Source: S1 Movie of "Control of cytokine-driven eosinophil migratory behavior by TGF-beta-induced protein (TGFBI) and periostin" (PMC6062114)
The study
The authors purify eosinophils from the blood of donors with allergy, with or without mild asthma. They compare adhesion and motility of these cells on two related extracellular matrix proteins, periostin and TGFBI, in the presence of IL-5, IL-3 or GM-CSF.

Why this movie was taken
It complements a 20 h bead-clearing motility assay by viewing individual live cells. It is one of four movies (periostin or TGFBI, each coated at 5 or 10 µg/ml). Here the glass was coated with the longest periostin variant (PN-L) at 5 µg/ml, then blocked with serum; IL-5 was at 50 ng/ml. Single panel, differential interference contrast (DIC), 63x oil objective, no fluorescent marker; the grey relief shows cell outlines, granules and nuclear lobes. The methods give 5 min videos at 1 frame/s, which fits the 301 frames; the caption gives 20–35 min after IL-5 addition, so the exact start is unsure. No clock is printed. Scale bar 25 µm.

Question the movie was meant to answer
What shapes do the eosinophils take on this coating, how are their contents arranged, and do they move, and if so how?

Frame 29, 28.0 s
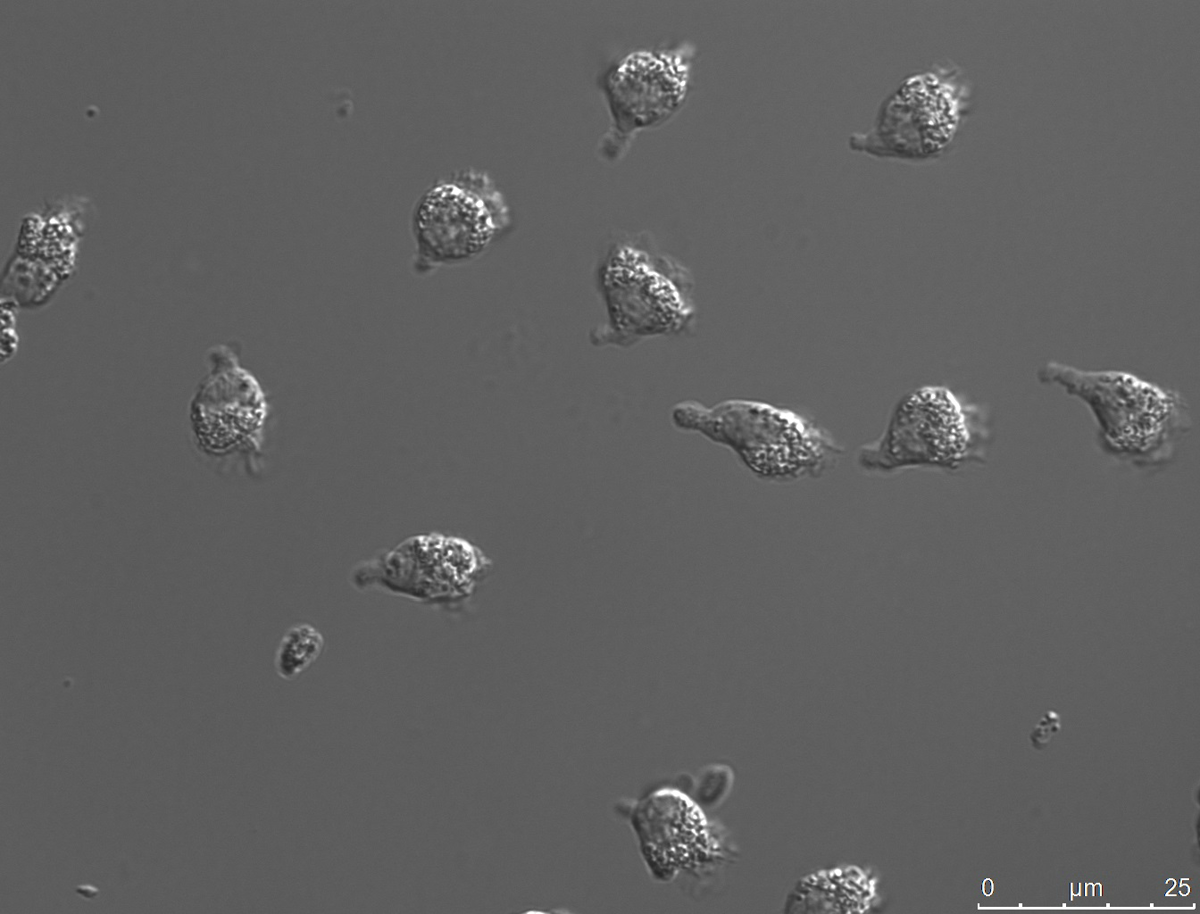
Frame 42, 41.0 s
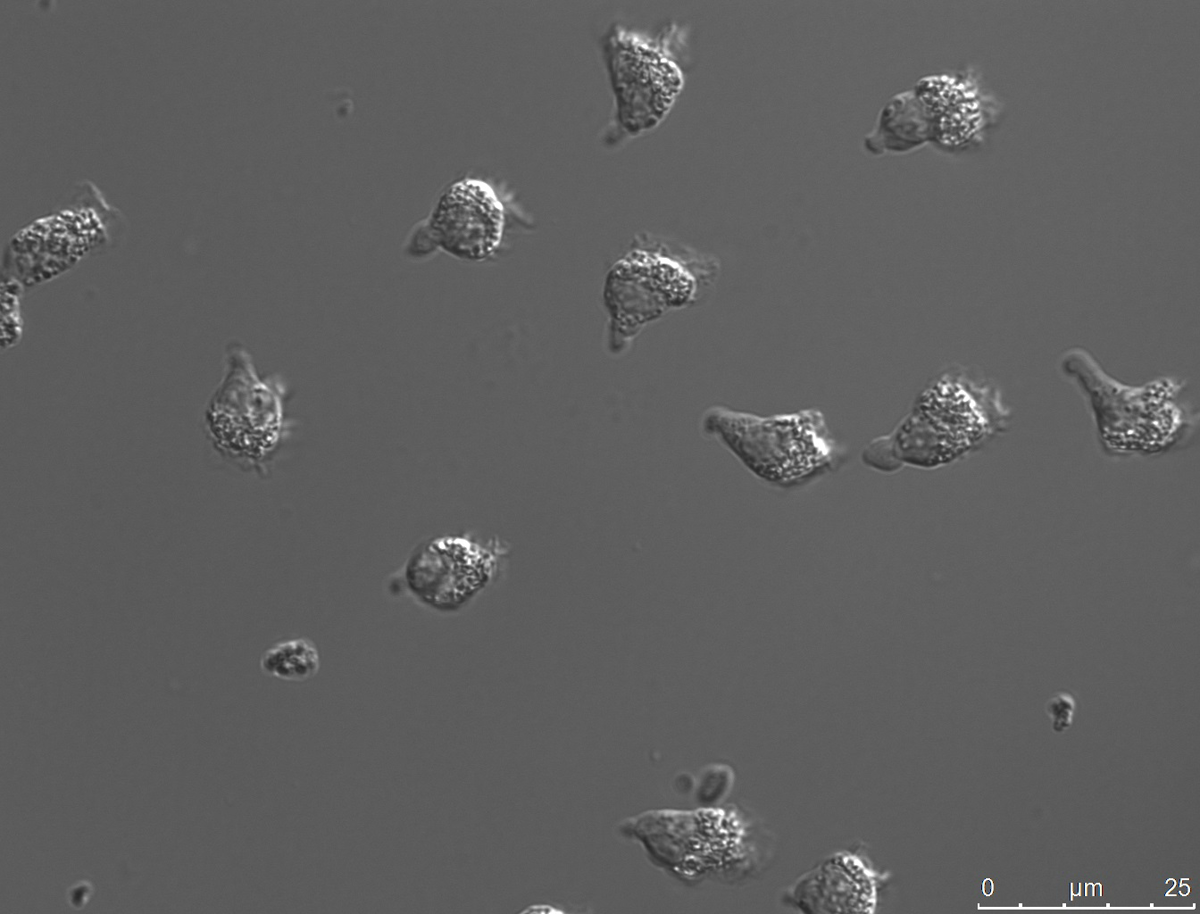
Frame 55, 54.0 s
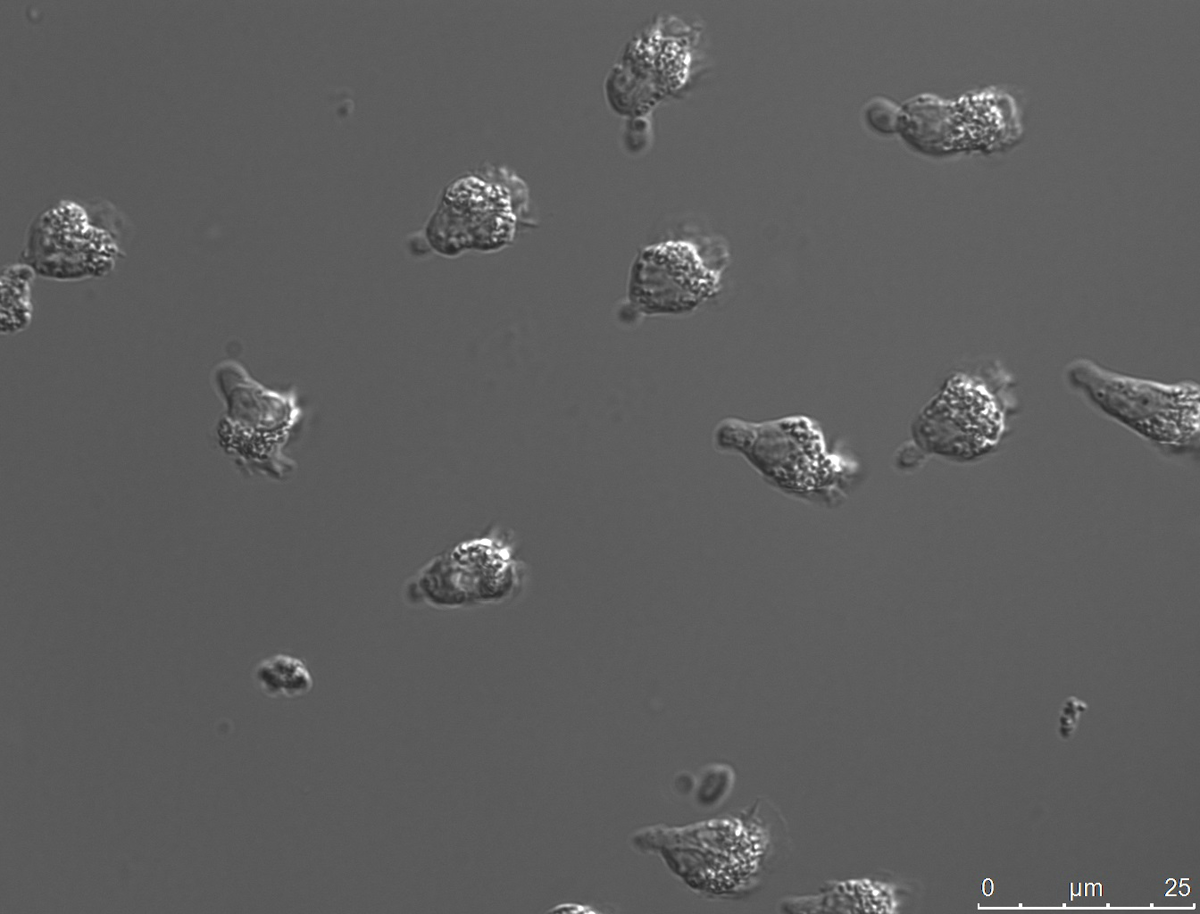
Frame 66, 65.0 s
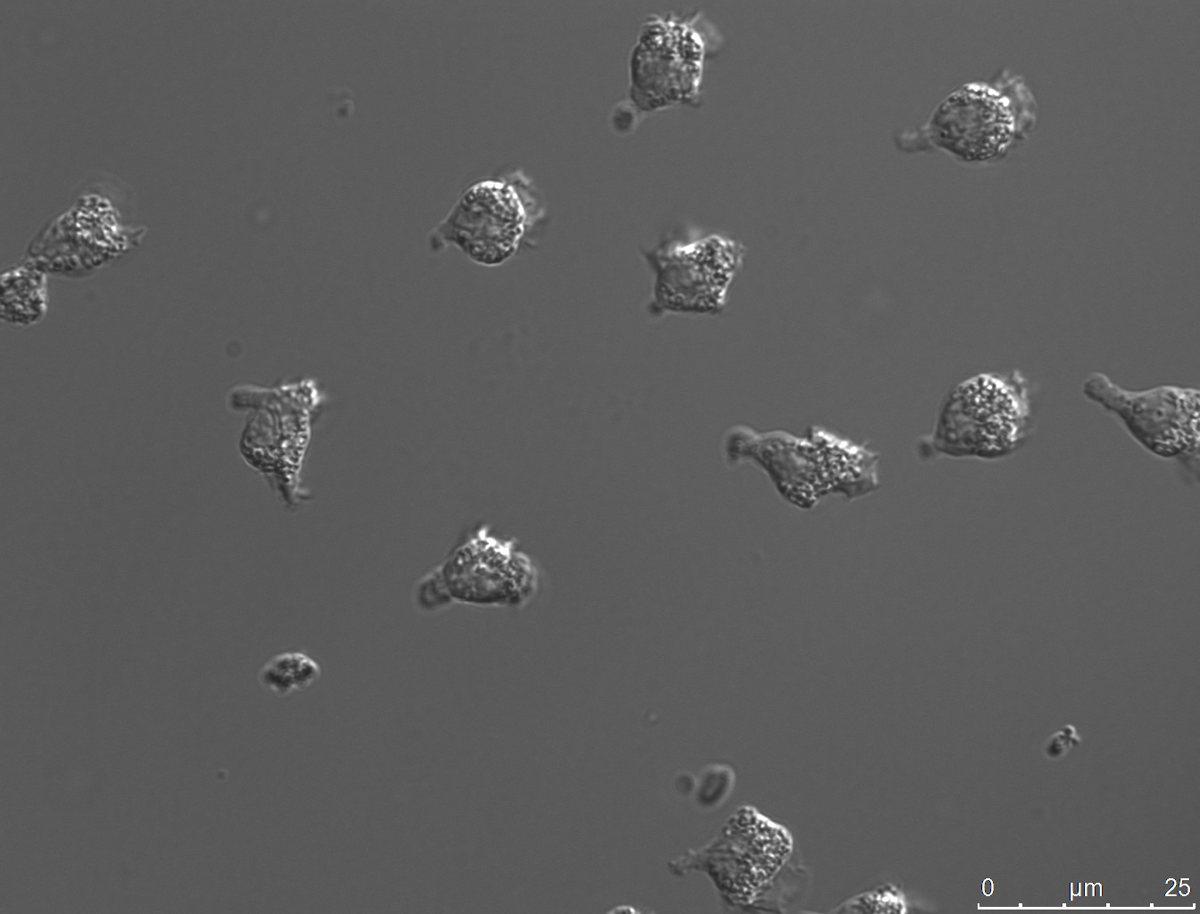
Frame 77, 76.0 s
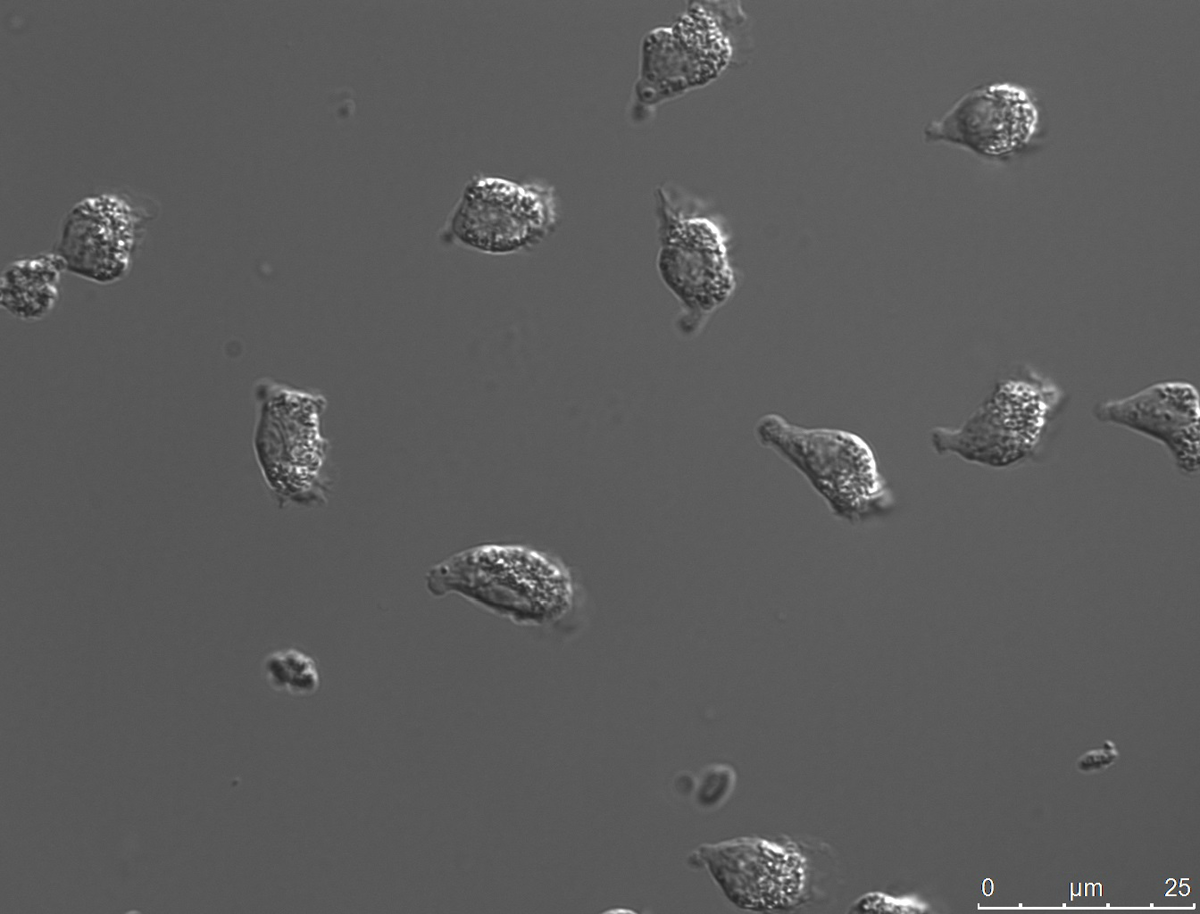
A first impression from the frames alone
A crawling eosinophil tows a granular body for most of the movie through a neck that stretches and recoils. Seen: the body is adjacent to or joined to the cell from its entry (about 17-25 s) to 300 s. It follows each turn, lags on a long thin neck at 205 s, swings in behind the rounded cell by 214 s, and swings around it when the front turns at 231-240 s. Fixed particles nearby do not move. Established: granulocytes can leave fragments and can bind platelets. Inference: the neck is a load-bearing, elastic membrane or cytoplasmic link. The body's texture resembles the cell's granular cytoplasm, so it could be the cell's own anucleate fragment, a damaged eosinophil or a platelet clump. The background does not mention any of these.

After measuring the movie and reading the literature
A crawling eosinophil tows a granular clump
In one movie, one crawling human eosinophil pulls a lump of granular material, about half its own size in outline, for nearly five minutes; the stretchy "neck" looks most like the cell's own tail with the lump stuck to it, but this was not tested with markers.

One eosinophil, of about 14 visible in frame 1 and in 1 of 4 movies, hauls a knobbly granular body. What the neck and body are made of could not be tested: that needs membrane, DNA, granule and platelet labels, and a cut of the link.

The towing itself is seen. The pair is already together at the image edge in frame 1 and stays joined to frame 301. Between frames 56 and 301 the cell travels about 50 µm and the body 47 µm, and their rightward steps correlate strongly (0.83 over ten frames). The vertical correlation is weak (0.25), because the body swings. A loose clump also drifts right, but only 23 µm, and its steps do not follow the body's. A mechanical link is the best account.

The stretch is moderate. Centroid separation averages 10.3 µm and peaks at 12.4 µm at frame 208, after the body has lagged (2.5 against 4.0 µm, frames 190-205). In the next second the body moves 3.9 µm, against a median of 0.32, and blurs as if lifted from the glass. Most of that jump is a sideways swing; the separation falls only to 10.7 µm over eight seconds. A second swing follows the turn of the cell front at frames 231-241.

What is the neck? In frames 228-245 a smooth taper from the cell's rear runs along one side of the body, while a beaded nub of the body touches the cell separately. Cells without cargo carry smooth rear knobs too. The simplest reading is an ordinary uropod with a clump stuck to it, about 70%. Against it, the neck looks continuous and partly granular at frames 200-207, a lobe taken for the tail tip later becomes a ringed round object, and my neighbour control measured whole-cell length (5 cells), not tail length. Passive elasticity is not separated from active contraction.

The body's identity is open. Its texture frequency (0.89 per µm) lies between the cell's granular front (0.99) and its rear (0.81), above the loose clump (0.69); ranges overlap. Eosinophil debris, a cytoplast or a platelet clump all fit.

None of the three other movies showed such a body in the frames sampled.

The source paper describes a 'trailing tail'. The text read and Fig 3 show no cargo. The nearest paper I opened reviews platelets bound to eosinophils in asthma. What is left as new is a live record of one cell towing one unidentified clump, a modest case of a known kind.

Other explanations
1. The cell's own anucleate fragment joined by a cytoplasmic neck: about 20%. For: granular body, apparently continuous neck at frames 200-207, no nucleus visible in the body. Against: beaded nub beside a smooth taper at 228-245; formation is never seen because the pair predates the movie; no granules were noticed passing, but this was not measured.
2. A second eosinophil, living or dying, attached behind: about 5%. For: granules. Against: half the area, no lamella or polarity, blurs on release.
3. Another kind of link, such as matrix or DNA strand: about 4%; not testable in DIC.
4. Chance neighbour carried by flow, or tracking, drift or splice artefact: about 1%. Against: steps do not correlate with the loose clump, twice its net rightward travel, turns with the cell. For: the loose clump also drifts right, and only one such clump was compared over the whole window.
Within the best explanation, platelet clump and dead-eosinophil debris cannot be told apart.

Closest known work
Nearest opened: PMC5550710 (passages), a review: platelets are found bound to eosinophils in asthma blood and adhere through P-selectin/PSGL-1. Same: small bodies bound to eosinophils. Differs: no live towing in the passages read, and our body is unidentified. Left as new: only the live record of one eosinophil hauling a clump at its rear for about 5 min.
Not opened, search abstracts only: PMC2671458, flotillins interact with PSGL-1 and gather in the neutrophil uropod, a plausible reason for a sticky tail; PMC3808352, filamin-A and uropod retraction in neutrophils, no cargo; PMC5116072, platelets on intravascular neutrophils; PMC7910834, IL-5-induced eosinophil polarization.
None of the results returned describes this, but the searches covered titles and abstracts only.

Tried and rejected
Drift registration on the small disc gave erratic shifts, because moving cells crossed the crop; rejected. The first segmentation returned nothing; replaced by a local-variance mask. Backward watershed tracking failed at about frames 206-208 (body area 8 px), so its apparent minimum separation of about 7 µm was rejected and frames 203-213 re-split with eye-placed markers. First starting coordinates were wrong (error) and were corrected. Texture frequency did not decide identity. Long axis of neighbours was tried as a tail control but does not isolate the tail, so the earlier claim that neighbour tails vary 'as much' is withdrawn. The disc near (710, 870) is not a permanent fixed control: another cell moves it after about frame 250.

